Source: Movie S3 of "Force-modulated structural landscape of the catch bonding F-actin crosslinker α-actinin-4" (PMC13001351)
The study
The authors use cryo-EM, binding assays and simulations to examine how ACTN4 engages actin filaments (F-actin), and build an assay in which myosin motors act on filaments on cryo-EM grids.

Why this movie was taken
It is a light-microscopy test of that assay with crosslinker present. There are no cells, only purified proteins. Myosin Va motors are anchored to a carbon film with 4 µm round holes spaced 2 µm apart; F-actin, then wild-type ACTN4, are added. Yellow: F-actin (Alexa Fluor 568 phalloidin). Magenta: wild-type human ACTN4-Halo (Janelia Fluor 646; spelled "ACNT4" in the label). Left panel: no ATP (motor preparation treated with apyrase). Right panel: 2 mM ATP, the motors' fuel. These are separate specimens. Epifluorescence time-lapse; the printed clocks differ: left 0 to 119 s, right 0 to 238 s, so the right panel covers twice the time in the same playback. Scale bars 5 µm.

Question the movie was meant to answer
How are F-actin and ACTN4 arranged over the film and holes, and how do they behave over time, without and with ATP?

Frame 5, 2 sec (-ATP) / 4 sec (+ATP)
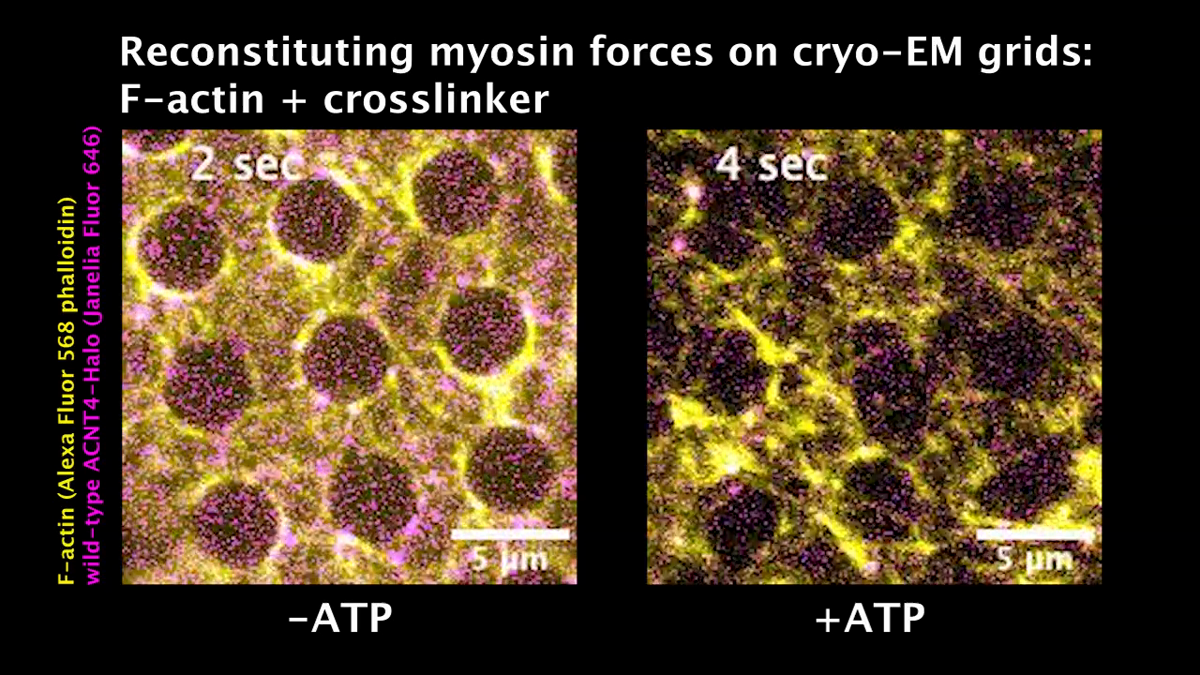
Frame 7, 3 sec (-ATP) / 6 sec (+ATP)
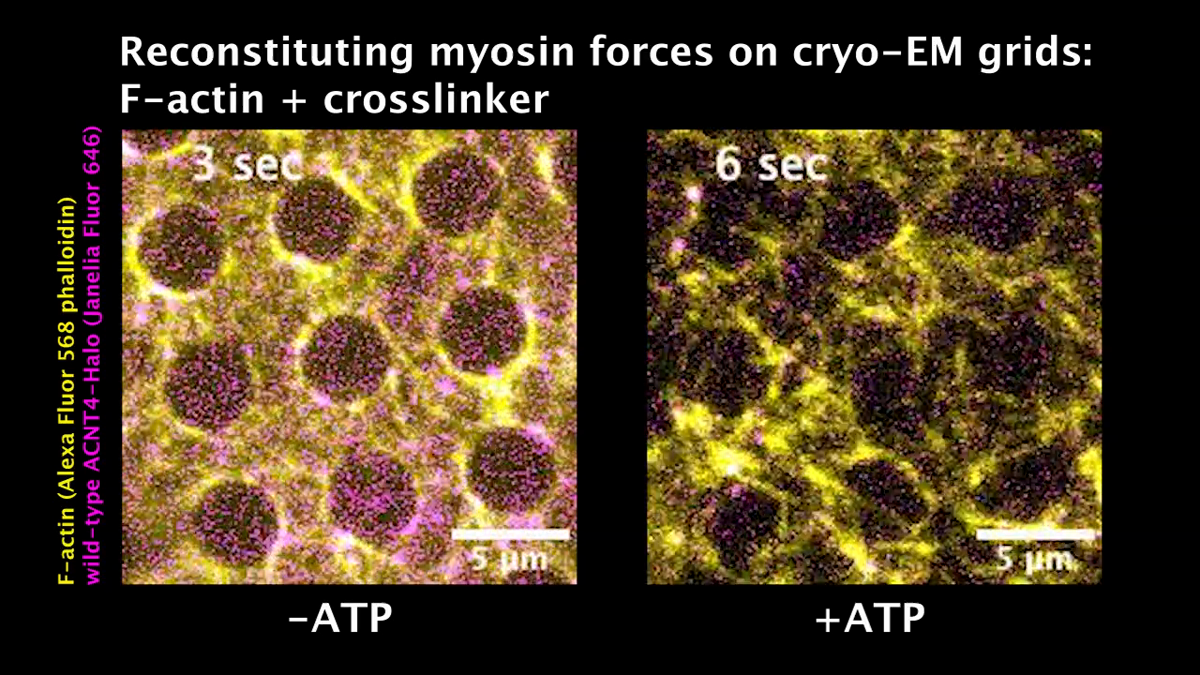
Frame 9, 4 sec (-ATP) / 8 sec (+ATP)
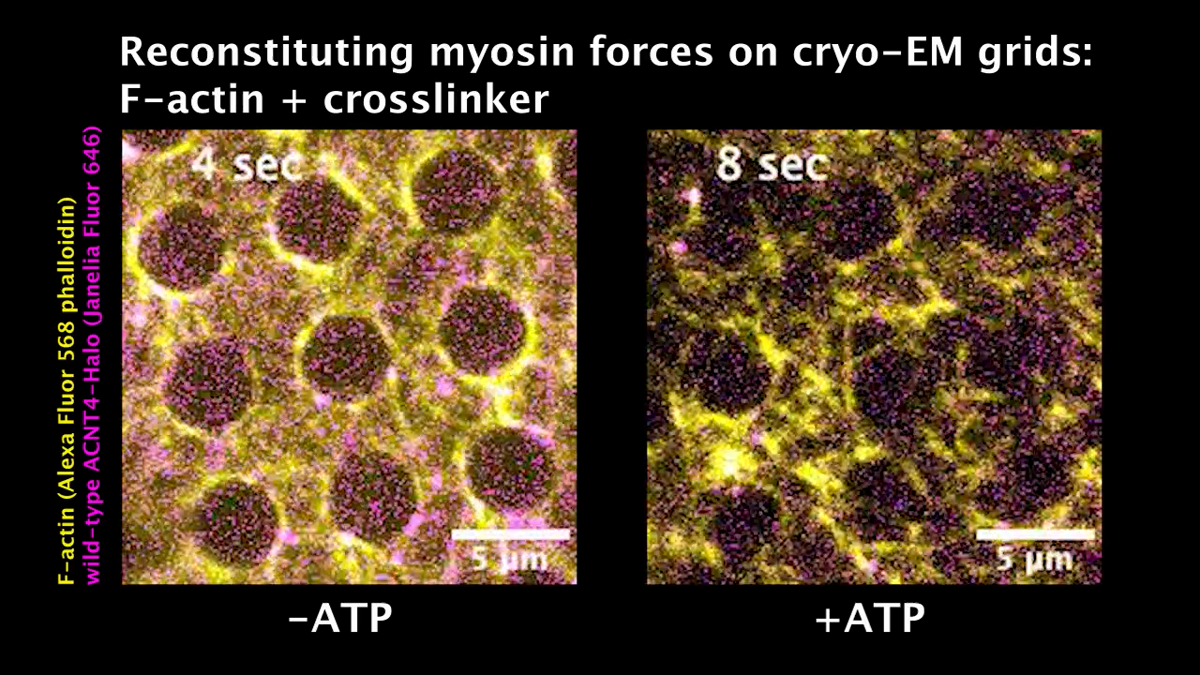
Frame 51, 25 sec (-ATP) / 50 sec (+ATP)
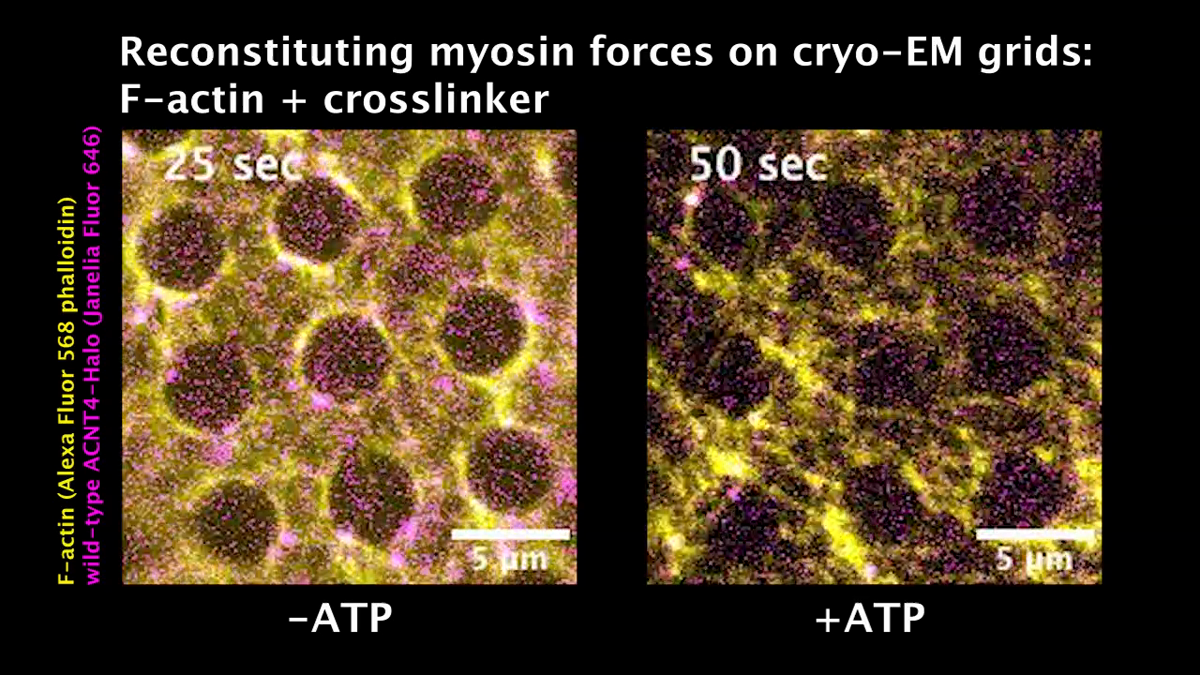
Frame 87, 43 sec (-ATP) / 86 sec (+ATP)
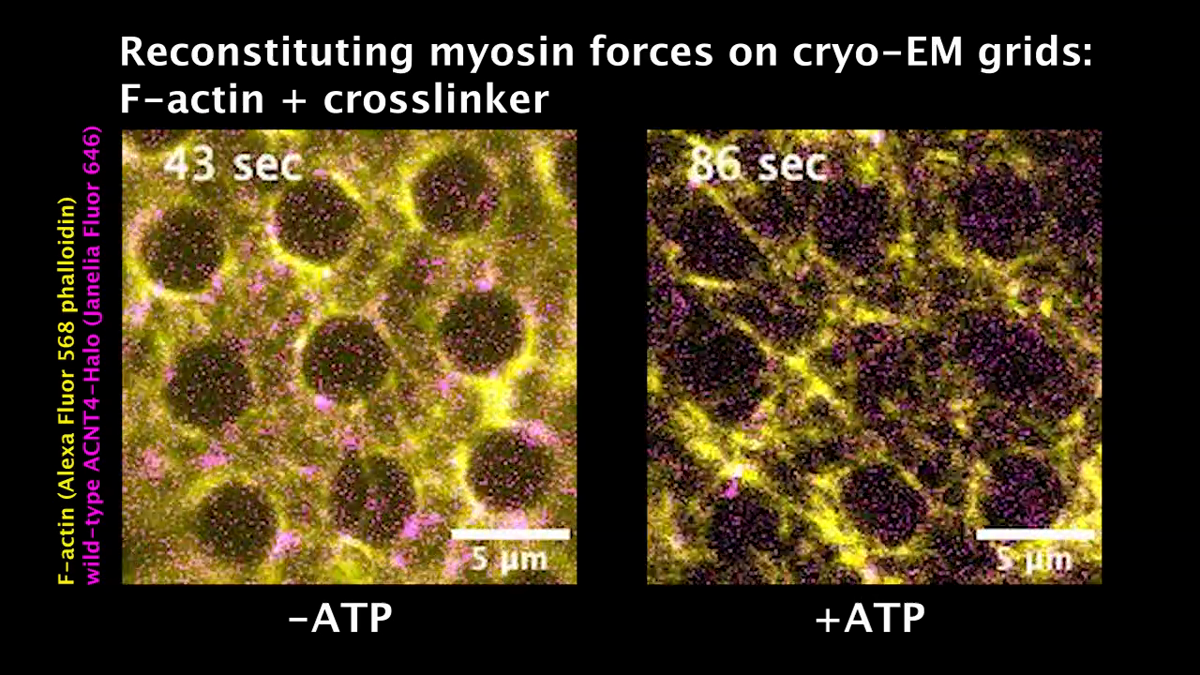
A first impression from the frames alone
Two ACTN4 foci on one rim separate in opposite directions as the F-actin arc between them fades. At first the two foci sit about 2 µm apart (by eye, against the scale bar) at either end of F-actin on the hole's left rim. An arc still runs between them at about 50 to 68 s. By 74 to 80 s the arc is faint or absent and the foci are roughly 4 µm apart, the lower one moving down the film and the upper one shifting the other way. Opposite motion rules out field drift or bulk flow as the sole cause. One reading is that a crosslinked strand tied both foci while motors pulled them apart, and that its slippage, severing or unbinding let them separate. The notes report both movements but do not connect them to the linking strand. The break itself is not resolved, and the arc may simply have moved out of focus.

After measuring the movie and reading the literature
Two crosslinker spots part before actin dims
In one event with motor fuel present, two bright crosslinker spots at the edge of a hole moved apart in opposite directions, and the actin along the edge between them dimmed lastingly only about 20 seconds after they sped up, which gives no support to the idea that loss of that strand set them free.

First, what cannot be tested: this is one event, with no raw data, no visible motors and no polarity marks, and Movie S2 carries no ACTN4. Cause is therefore inferred.

Seen: two bright ACTN4 spots beside the upper-left +ATP hole sit about 2.3 µm apart and travel together for 28 s, then part slowly to 2.8 µm by 62 s while both move down the film. At 60-61 s (57-64 across four fits that exclude clock-covered times) the speed of separation rises from 5-15 to 70-74 nm/s. Between 62 and 80 s the upper spot moves 0.60 µm up and the lower 0.85 µm down, reaching 4.3 µm, while the holes shift by under 1 px. No other measured pair did this: 0 of 10 with ATP, 0 of 3 without. The motion is real but unusual even with ATP.

The proposed cause is not supported. Rim F-actin between the spots dips to 0.76 at 64-66 s, recovers to 0.97 at 68 s, dips again at 74 s, is visible at 76-78 s and falls lastingly at 80 s (78-82), about 20 s after acceleration. The fall is local: the same window at five other holes does not follow, and none of 34 bright rim sectors halves, although the margin is narrow (0.47 here against a lowest 0.51). Four earlier dips of the same kind were followed by 0.2 µm of separation at most, once. A hidden break of one filament within a bundle at 60-64 s remains possible.

I also tested a tempting alternative, that a bundle shifting from over the hole onto the rim set off the separation. The ridge made two outward shifts; only the second came with faster separation. That lowers it to a minor possibility.

The simplest account is that the spots ride on different moving bundles, probably motor-driven, with the actin between them later rearranged. Sliding within one shared bundle is a live rival.

The authors report gliding, taut bundles and ruptures, the last in another hole of this field (Fig. 3C, Fig. S9), but do not track spots. The nearest opened paper, PMC10462062, shows filament pairs torn apart in opposite directions by surface myosins when an engineered link breaks. What is left as new is small: in one event, acceleration preceded lasting loss of the strand. Polarity-marked filaments and many ACTN4 spot pairs would be needed to go further.

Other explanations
1. Strand broke and released the spots (first reader's reading). For: the arc does halve, locally; a modest arc dip to 0.76 at 64-66 s falls in the first images of the faster phase; the paper reports ruptures in this field. Against: that dip recovers to 0.97 at 68 s; the lasting loss is about 20 s late; 4 earlier dips (2, 32, 38, 44 s) were followed within 6 s by changes of -0.07, -0.04, +0.21 and +0.04 µm, so at most 1 of 4 preceded any separation. An unresolved break of one filament inside a bundle at 60-64 s is not excluded. About 15%.
2. Filaments of one shared, unbroken bundle slide past each other and the overlap thins. For: arc spans the gap to about 78 s, then halves. Against: no filament marks; later loss is abrupt rather than proportional to separation. About 15%.
3. Drift, flow or defocus alone. Against: opposite directions, hole shift under 1 px, other pairs and other rims steady. Under 3%.
4. Tracking swap. The third spot near (280,700) is separately detected in most images from 56 to 90 s. About 5%; the lower spot is weak at 62-66 s.

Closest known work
PMC10462062 (opened) is nearest: surface motors tear apart filament pairs joined by an engineered capping-protein link, which 'explosively separate in opposite directions' on breakage; median 26-29 s, n = 130. Same: opposite motion on a motor surface. Differs: defined link and resolved break. Left as new: only that in 1 event an ACTN4 spot pair accelerated apart before the intervening F-actin was lost.
PMC13001351 (source, opened): gliding and bundle rupture with ACTN4; no spot-pair tracking.
PMC11343212 (opened): myosin-5/6 on holey film; desultory motion and breakage, no ACTN4.
PMC11118565 (opened): motor assay with zyxin bridging broken filaments; alpha-actinin in non-motile bundles.
PMC3388086 (opened): myosin II contraction with apolar crosslinkers; different motor and geometry.

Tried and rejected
The arc-shift trigger I favoured earlier came out 1 of 2 and is no longer part of the main explanation. A lag correlation of arc brightness with separation rate was negative at most lags, including arc-leading lags, and is not decisive. The moving arc window was replaced by a fixed one, and the other-hole control, first run only in the moving window, was rerun in the fixed window. Separations after 80 s dropped (clock overlap). Weak spots with jumps of 39-47 px in both panels rejected as noise tracks. One drift call failed on a library option and was rerun.

